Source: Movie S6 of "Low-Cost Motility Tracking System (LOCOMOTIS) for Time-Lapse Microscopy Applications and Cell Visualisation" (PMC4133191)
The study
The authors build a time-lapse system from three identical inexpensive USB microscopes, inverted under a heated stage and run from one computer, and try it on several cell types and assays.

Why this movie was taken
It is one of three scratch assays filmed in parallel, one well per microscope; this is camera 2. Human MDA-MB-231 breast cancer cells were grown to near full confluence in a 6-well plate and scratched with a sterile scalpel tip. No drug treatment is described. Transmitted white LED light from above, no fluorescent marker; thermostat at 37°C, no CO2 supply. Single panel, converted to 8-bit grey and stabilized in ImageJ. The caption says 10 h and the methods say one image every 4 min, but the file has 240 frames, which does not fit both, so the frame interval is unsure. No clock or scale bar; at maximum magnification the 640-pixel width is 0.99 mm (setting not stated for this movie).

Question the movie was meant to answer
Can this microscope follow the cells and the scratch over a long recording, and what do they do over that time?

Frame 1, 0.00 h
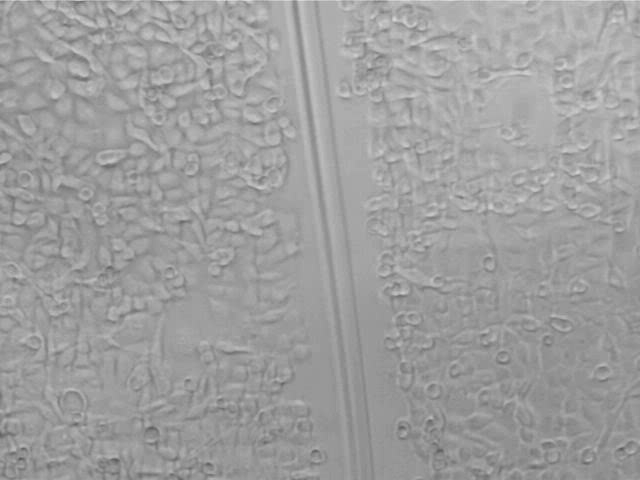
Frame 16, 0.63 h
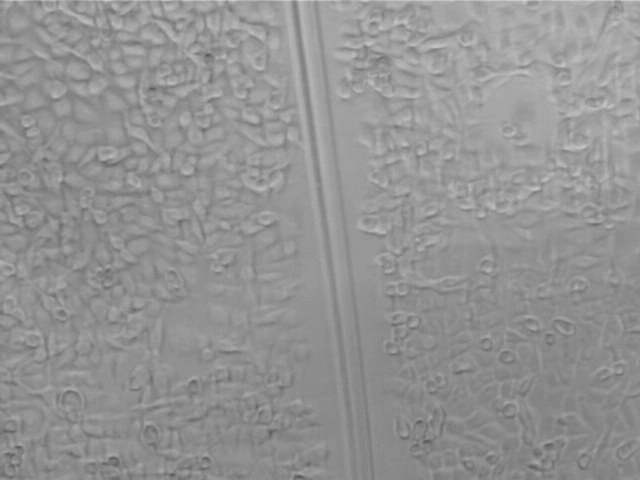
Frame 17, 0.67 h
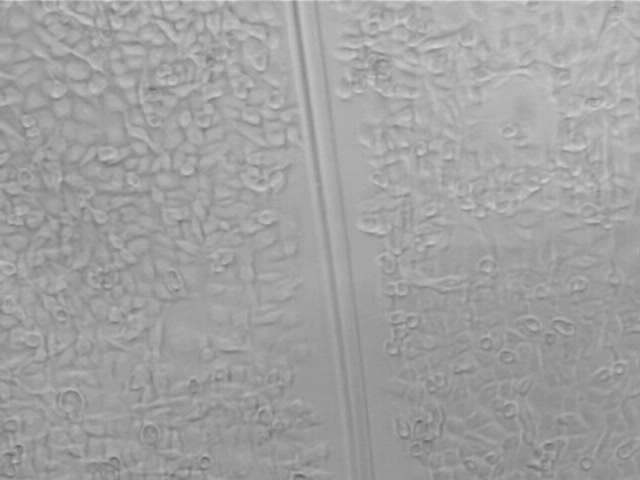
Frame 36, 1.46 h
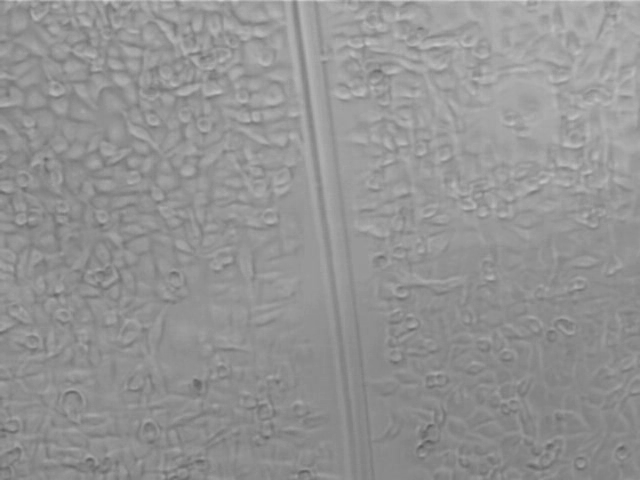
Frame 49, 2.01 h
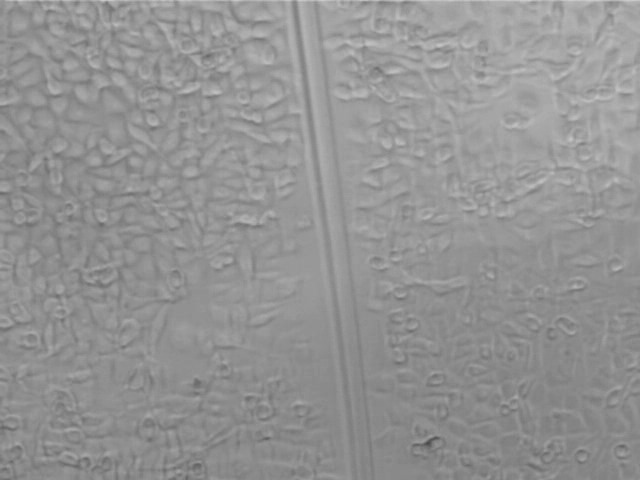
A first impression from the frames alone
Cells reach the groove within hours but none clearly crosses it in 10 h. Seen: flat cells lie against both sides of the groove in the upper half by about 4.4 h, and no cell body clearly crosses afterwards. My earlier notes say the sister wells show the same. Known: these cells enter free space as individuals, and surface grooves can steer cells. Inference: the cut plastic may act as a topographic or poorly adhesive barrier, so a scalpel assay would measure groove avoidance as well as motility. Lost relief could hide thin late bridges.

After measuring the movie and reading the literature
Cancer cells mostly stop at scalpel groove
In three wells, the groove cut by a scalpel stayed much emptier than the bare plastic beside it, but at least one breast cancer cell stretched across it and some margins stopped on uncut plastic, so a barrier is possible but unproven.

The deciding comparison, a gap of equal width on uncut plastic, is not in this paper, so these movies cannot show that the scalpel groove causes the halt. And one measurement contradicts the strong wording: in camera 3 a cell enters the groove from the left wall by frame 147 and spans to the right wall by frames 227-233.

What survives is narrower. I straightened the three sister scratch movies along the groove. In 3 of 3 wells the groove floor stays much emptier than the plastic beside it. In the main movie its texture stays near 1 grey level throughout, while the strips on either side, bare at first, rise to about 5 before the whole image loses relief. By one threshold the main floor goes from 0 at 4 h to 8.8% at 9.6 h, against 30-40% in the strips. The floor was corrected for its own early baseline and the strips were not, which flatters the early contrast; the texture measure does not have that bias.

Do cells actually reach the groove? Of 12 half-margins, 4 are within 3 px of its edge at 4.2 h and 8 at 9.2 h. Both upper margins of the main movie are there by 4.2 h, as the first reader said. Four end short, on uncut plastic, including the whole right side of camera 1 by 29-38 px. That fits general slowing, in a stage with no CO2 supply, and so does a halving of temporal change in the far left of camera 1.

Camera 1 keeps focus and is the best view. One cell lies stretched along the left wall during frames 160-236, as edge guidance would predict. It also edges inward, and a floor signal at the same place means partial entry is not excluded. A lower stretch of that margin reaches the groove only near 8 h, so it had little time to cross. Late moving signals in the upper main groove could be cells, protrusions or defocus.

I put a leaky barrier or guiding edge at 50%, slowing or too little time at 33%, hidden crossing at 14%. Groove shape, depth and adhesion were not measured.

The paper gives no closure rate or groove effect; Fig 10B shows two gaps reduced to about the groove without comment. The nearest paper, PMC6718675, already raises plate damage as a concern, yet found shallow scratches no impediment. Edge-following on grooves is known in Schwann cells. What is left is a modest new example of a known kind.

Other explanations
(1) General slowing or simply too little time, with no groove-specific block (about 33%). FOR: 4 of 12 half-margins end short of the groove on uncut plastic, the camera 1 right front by 29-38 px; lower-left main also stays short by eye; no CO2 supply; in focused camera 1 far-left temporal change falls from 8.4 to about 4-5. AGAINST: far-right change there does not fall (3.2-4.1); upper main fronts sit at the groove line from 1.7 h (left) and 5 h (right) to the end, with strips next to it occupied.
(2) Thin or late crossings hidden by groove optics and lost relief (about 14%). FOR: contrast falls 2.7-fold in main and camera 3; main floor events; nine camera 1 floor events. AGAINST: fixed speckle on the camera 1 floor looks unchanged (visual only); the same optics show the camera 3 cell.
(3) Opposed margins hold each other back by contact (about 3%). Not separated here.

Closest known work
Nearest, opened: PMC6718675. It says plate damage may affect migration rates and measures scratch relief by AFM (160-250 nm for tip and magnet; scalpel scratch as positive control); that relief was no impediment to closure. This speaks for groove effects being a known worry and against shallow grooves as barriers. Differs: equine chondrocytes/tenocytes; no migration over the scalpel cut in the parts read.
PMC3176770 (opened): Schwann cells on 30/60 um moulded, laminin-coated grooves move parallel and keep contact with plateau edges for medians of 175 and 170 min. Same edge-following; other cell and substrate.
PMC3857040 (opened): scratching can damage the ECM. PMC11032384 (opened): matrix in the wound path undefined. PMC12731330 (opened): ECM damage in general. Opened without anything on grooves: PMC12723282, PMC521074; no match: PMC6209583, PMC10514857. PMC5997297 seen in search only.
Left as new: only the time-lapse case of MDA-MB-231 cells held, leakily, at a scalpel groove in three wells.

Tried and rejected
Fixed-gain views saturated; local high-pass used instead. Front measure is noisy and sometimes moves backwards. Nine camera 1 floor events were set aside as slow changes of fixed speckle, by eye; at least the one at s 154-164 coincides with a cell at the wall and may be real. Camera 1 straightening fails near the ends, so s 90-420 only. Floor and strip fractions were not baseline-corrected alike. Not run: injected-cell detection test, full count of edge cells, equal-width uncut control (none exists). Searches found no direct report of cells halting at a scalpel groove; they cover titles and abstracts only.

